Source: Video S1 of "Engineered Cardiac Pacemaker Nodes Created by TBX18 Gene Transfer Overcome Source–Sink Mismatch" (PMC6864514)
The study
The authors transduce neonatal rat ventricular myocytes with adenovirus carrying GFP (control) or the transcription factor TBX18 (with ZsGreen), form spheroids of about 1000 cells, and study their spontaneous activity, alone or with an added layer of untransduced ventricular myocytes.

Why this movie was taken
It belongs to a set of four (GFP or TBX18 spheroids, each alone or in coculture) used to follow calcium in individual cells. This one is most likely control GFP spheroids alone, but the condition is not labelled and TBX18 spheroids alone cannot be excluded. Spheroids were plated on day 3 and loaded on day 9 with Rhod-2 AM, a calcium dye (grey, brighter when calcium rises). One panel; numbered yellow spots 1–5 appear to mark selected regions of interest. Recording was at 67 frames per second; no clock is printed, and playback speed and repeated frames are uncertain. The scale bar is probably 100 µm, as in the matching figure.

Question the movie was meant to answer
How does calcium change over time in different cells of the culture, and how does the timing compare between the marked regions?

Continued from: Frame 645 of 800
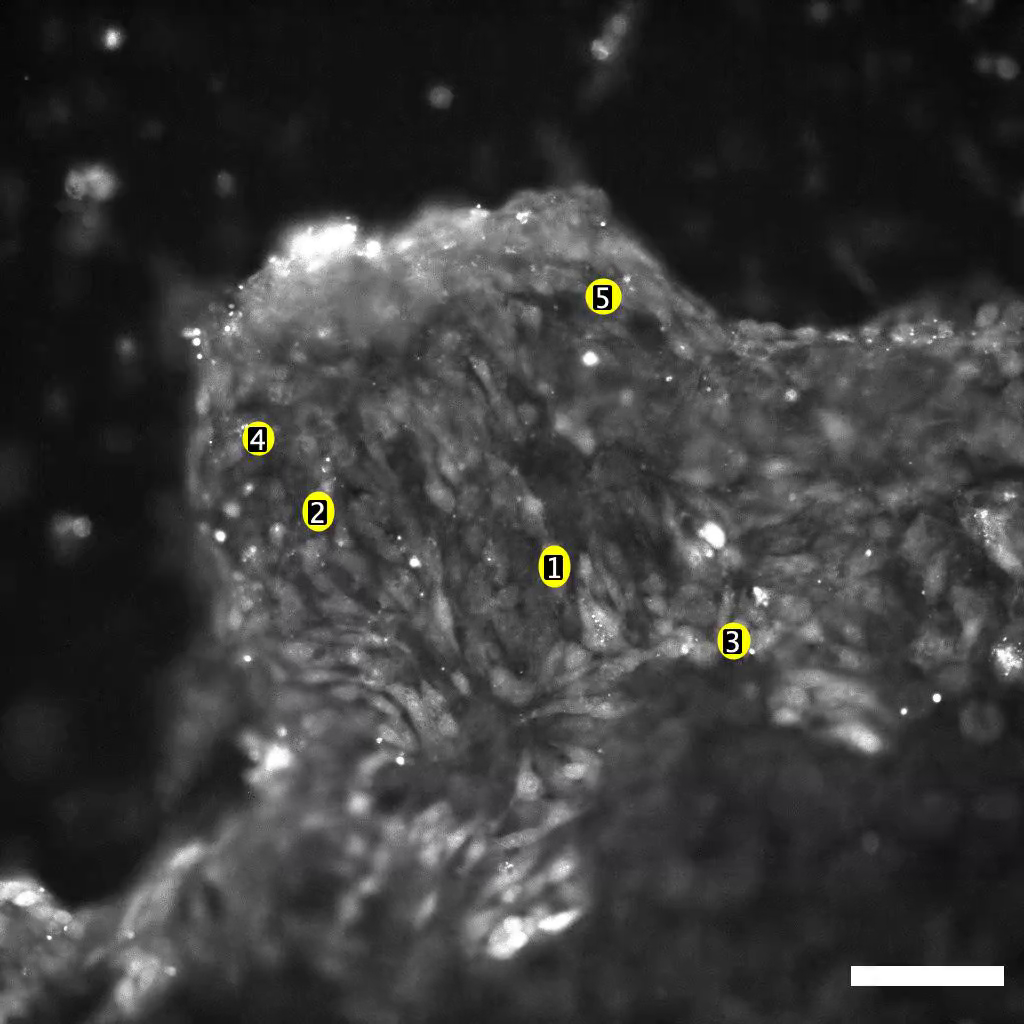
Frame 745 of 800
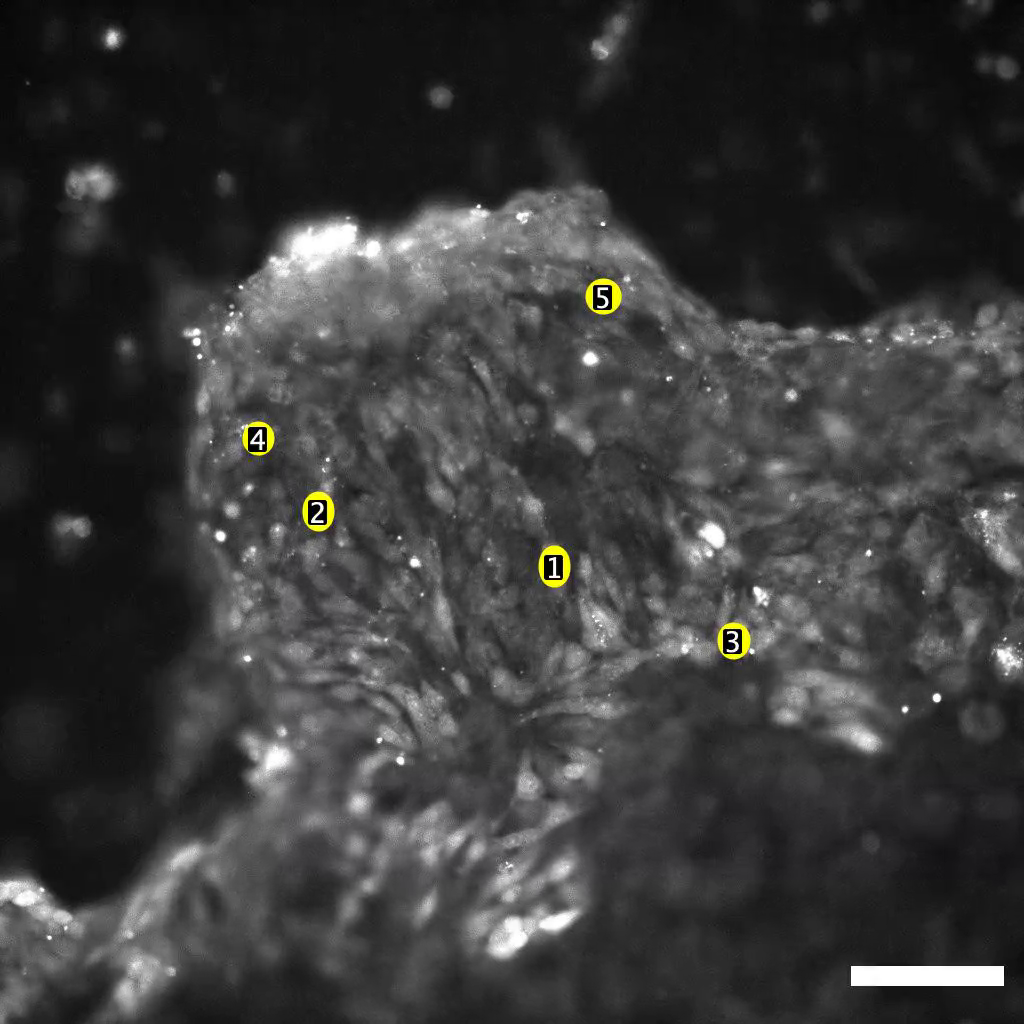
The pattern holds for another 1.5 s, if each frame is one exposure: about 23 local calcium rises, half of them in the sheet, and no shared beat. The active sheet cell beyond region 3 gains about 16% near frame 719. In the strip below the lobe, one blurred cell fires near frame 655 and another near frame 741. Beside the marked regions, spots rise by several per cent near frames 665 for region 2, 675 for region 5, 705 for region 4 and 713 for region 3, spread over about 0.7 s.

The cells return to their resting level after each rise, which argues against progressive calcium overload or widespread membrane damage. More probably each cell's SERCA and sodium–calcium exchanger restore low calcium before its store releases again.

No bundle shortens, and over about 11 s any regular rhythm of strong tissue-wide beats would be slower than roughly 5.5 per minute. An electrical pacing pulse would show whether these independently active cells can still be driven together.

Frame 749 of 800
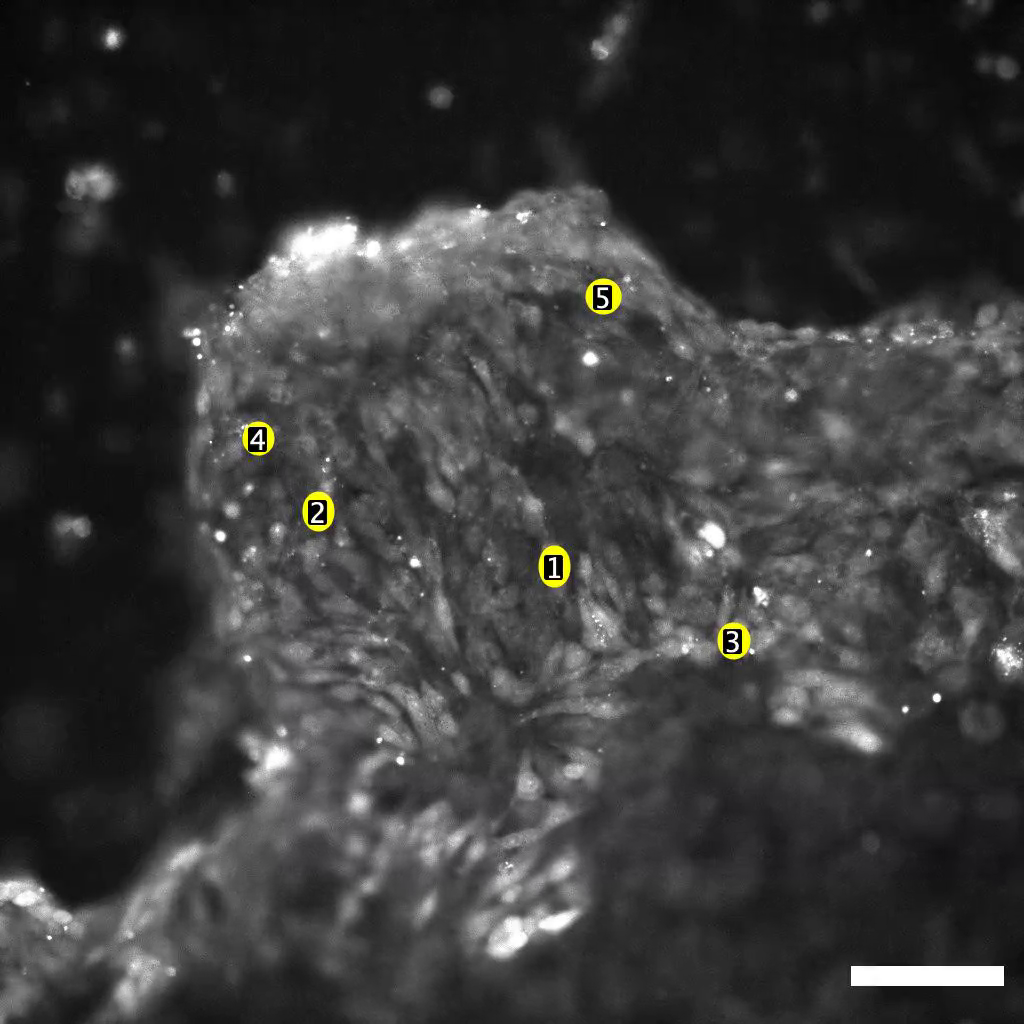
Even in this short step different cells are in different phases of their calcium cycle. In the strip below the lobe one blurred cell is losing Rhod-2 after its rise near frame 741 while another starts to brighten. In the sheet, one of the repeatedly active cells is also on its way down. The rest of the lobe, including the cells around region 1, holds level and no bundle moves.

Opposite changes at the same moment are hard to reconcile with one conducted impulse, which would put coupled cells in the same phase. They fit separate release and uptake in each cell.

The interval is only about 60 ms if each frame is one exposure, but it would be long enough to catch much of the upstroke of a strong shared transient, and none begins. If the abrupt changes at frames 251 and 501 were encoding refreshes, another is due near frame 751. A step there should count as a beat only if Rhod-2 keeps rising and then decays, or if the bundles shorten.

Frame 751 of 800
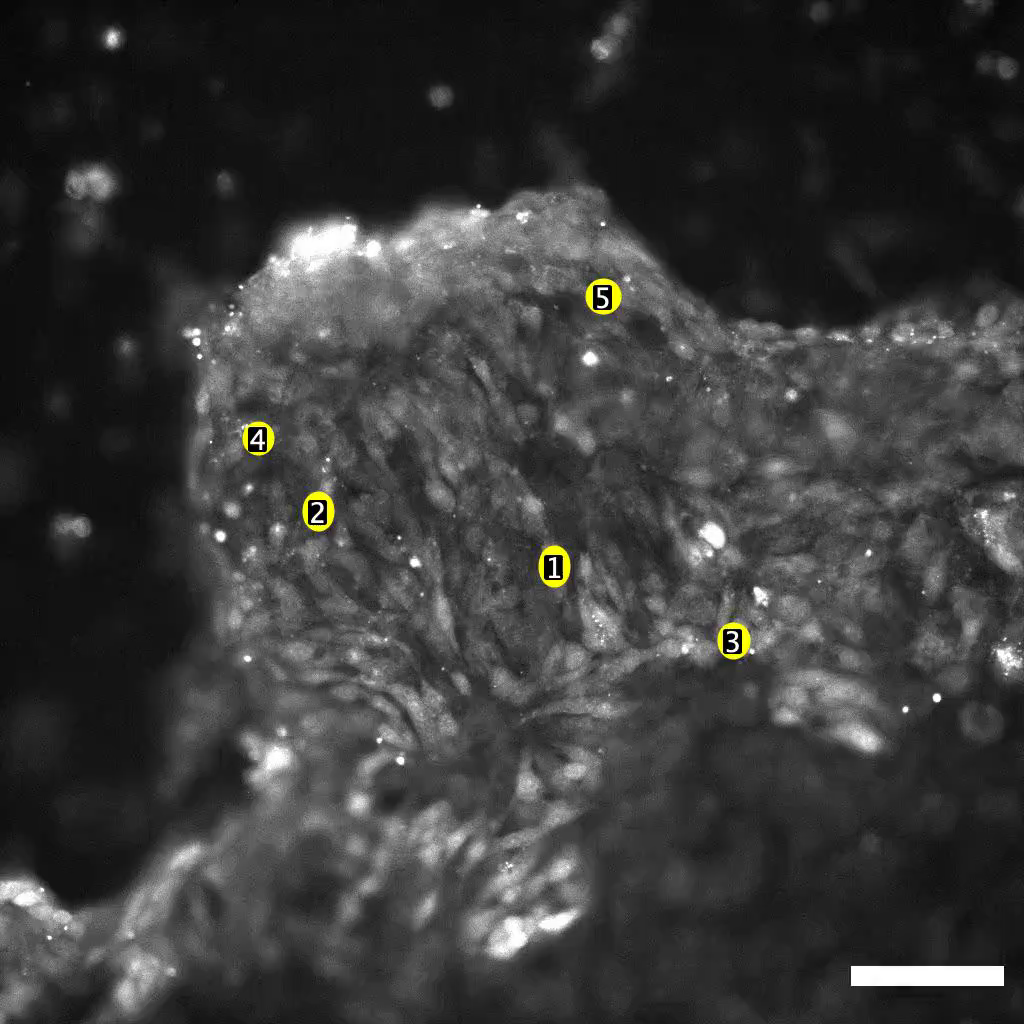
No shared calcium release accompanies the step predicted for this moment. Fine texture changes at once across the lobe, in the sheet around region 3 and in the empty area outside the tissue, while average Rhod-2 in lobe and sheet stays within about 0.1–0.2% of its level just before. A calcium transient should instead raise Rhod-2 within cells.

The third step at the same 250-frame spacing makes an encoding refresh the best explanation for all three. Independent of it, the blurred cell in the strip below the lobe that began to brighten a moment ago keeps rising by several per cent while the others do not join it. Its upstroke started before the refresh, so it is a local event and not part of the step.

About 30 ms is too short to exclude a weak shared upstroke here, but the 0.7 s left in the movie, if each frame is one exposure, should show whether one follows.

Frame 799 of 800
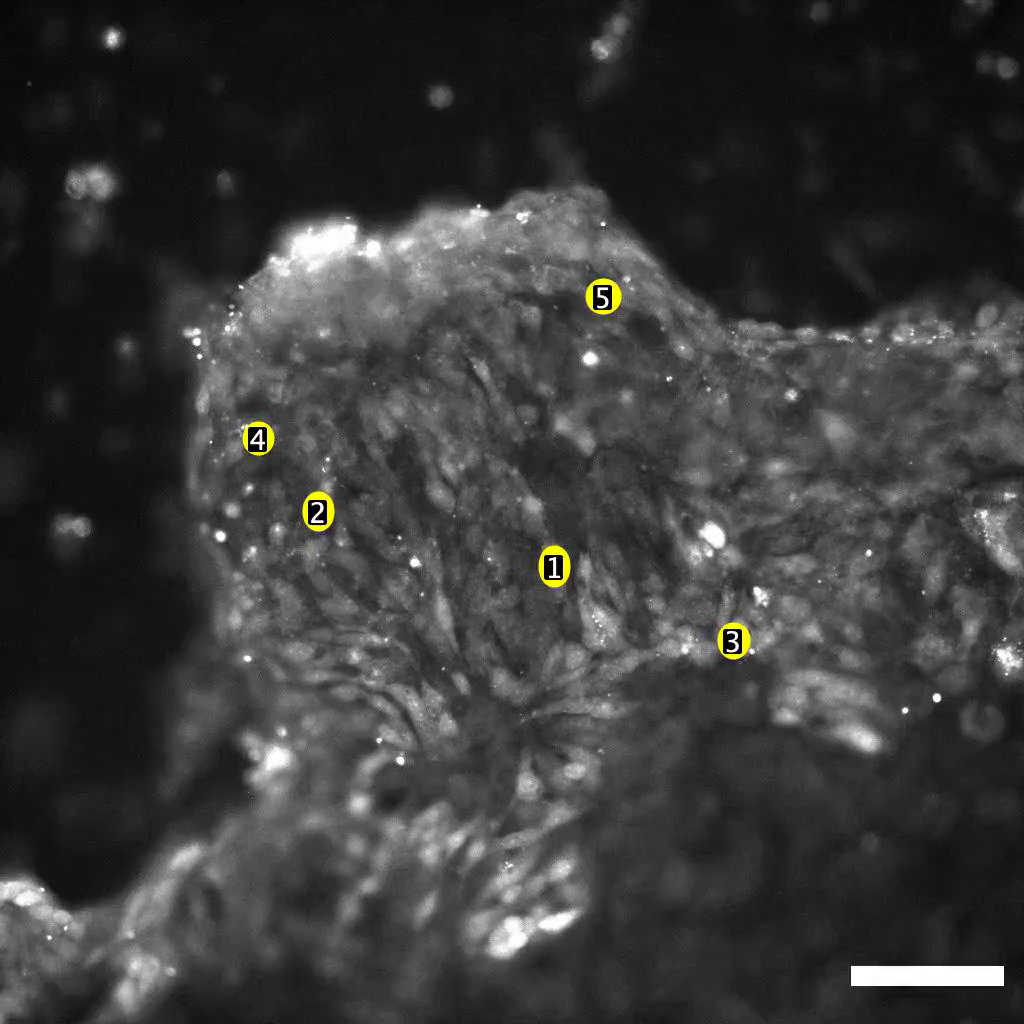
The cells stay uncoordinated to the end, and no beat follows the step at frame 751. In the last 0.7 s, if each frame is one exposure, the brightening cell in the strip below the lobe peaks near frame 755 and another near frame 781. Spots beside regions 1 and 5 peak together near frame 787, about 10% above rest, one beside region 4 near frame 795, and the active sheet cell near frame 791. The small cell in the curved bundle is rising for the fourth time as the movie stops. This late cluster may reflect a brief common trigger, but the average signal of the lobe changes by less than 0.3% and no bundle shortens, so it is not a tissue-wide beat.

Throughout about 12 s no strong shared transient appears, so any regular tissue-wide rhythm would be slower than about 5 per minute. Many single cells, however, release calcium repeatedly and at their own times.

Weak gap-junction coupling, release too small to bring resting neighbours to threshold, or calcium signalling in non-myocytes could each keep the activity local. The pattern does not tell GFP from TBX18 spheroids.

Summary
Neonatal rat ventricular myocytes from spheroids, probably with some fibroblasts, form a lobed tissue joined to adjoining sheets. In coupled, beating myocytes, action potentials trigger calcium entry and store release, and gap junctions spread the excitation so that neighbours rise together.

Here the tissue made no shared beat in about 12 s, if each of the 800 frames is one exposure, and no bundle visibly shortened. Any regular rhythm of strong tissue-wide beats would be slower than about 5 per minute. The cells were not silent, however. Roughly 110 small sites, in the lobe, the sheet and the out-of-focus tissue below, made about 250 local Rhod-2 rises of 6% or more, the largest close to 30%. More than half of the sites rose more than once. A typical rise took about 0.15 s and fell halfway in about 0.15 s, over an area some 15 µm across. Only 1–2% of the tissue was raised at any moment. Events became sparser toward the end.

The small cell in the curved lower bundle, for example, rose near frames 89, 361 and 471 and again as the movie ended; one sheet cell beyond region 3 rose about every 1–2 s. The abrupt texture steps at frames 251, 501 and 751 are encoding refreshes.

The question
The movie answers this. Calcium rises and falls in individual cells, at different and irregular times, on top of a level background. Cells beside the five marked regions rise by several per cent, but in no fixed order: those by regions 3, 2, 4 and 5 are spread over more than half a second around frames 267–305. Occasional near-coincidences (regions 1 and 2 near frame 102, regions 1 and 5 near frame 787) are not repeated with the same partners. Overall, events are timed close to what independent cells would give, with at most a weak excess of coincidences.

The spots cover the marked cells themselves, so these timings come from cells beside them, and compression hides faint events. In companion movies of the paper, shared transients raise the signal beside all marked regions together by about 12–24%; nothing like this happens here. The pattern does not identify the condition. It could fit weakly coupled GFP controls, and it could also fit TBX18 cells, since TBX18 lowered connexin-43 messenger 3.5-fold in cultured ventricular myocytes [PMC9408910].

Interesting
1. Touching cells fire out of step. In other work, confluent neonatal ventricular myocytes oscillate together and separated ones do not [PMC3338611]. Weak gap-junction coupling, too little release to excite neighbours, or non-myocyte signalling could explain it. My confidence is high that the activity is asynchronous, low about the cause. Dye transfer between cells, electrical pacing, and connexin-43, troponin and vimentin staining of the same cells would separate these.

2. Many local rises do not start everywhere at once: the half-rise takes about 60 ms to cross roughly 17 µm, against about 10 ms in the shared beats of the companion movies. This would suit release spreading from one store site to the next, as in calcium waves, for which about 100 µm/s is reported [PMC8706945]. The fronts here look somewhat faster, about 100–360 µm/s, and blur makes them uncertain. Confidence is moderate to low. Ryanodine against an L-type channel blocker, with voltage dye, would test whether action potentials are needed.

3. Some cells, notably one between regions 1 and 3, hold bright granular Rhod-2. The dye may sit in mitochondria, where Rhod-2 AM often accumulates, or in lysosomes, and so would underreport cytosolic calcium. My confidence is moderate that the signal is granular, low about its source. MitoTracker and LysoTracker co-staining would locate it.

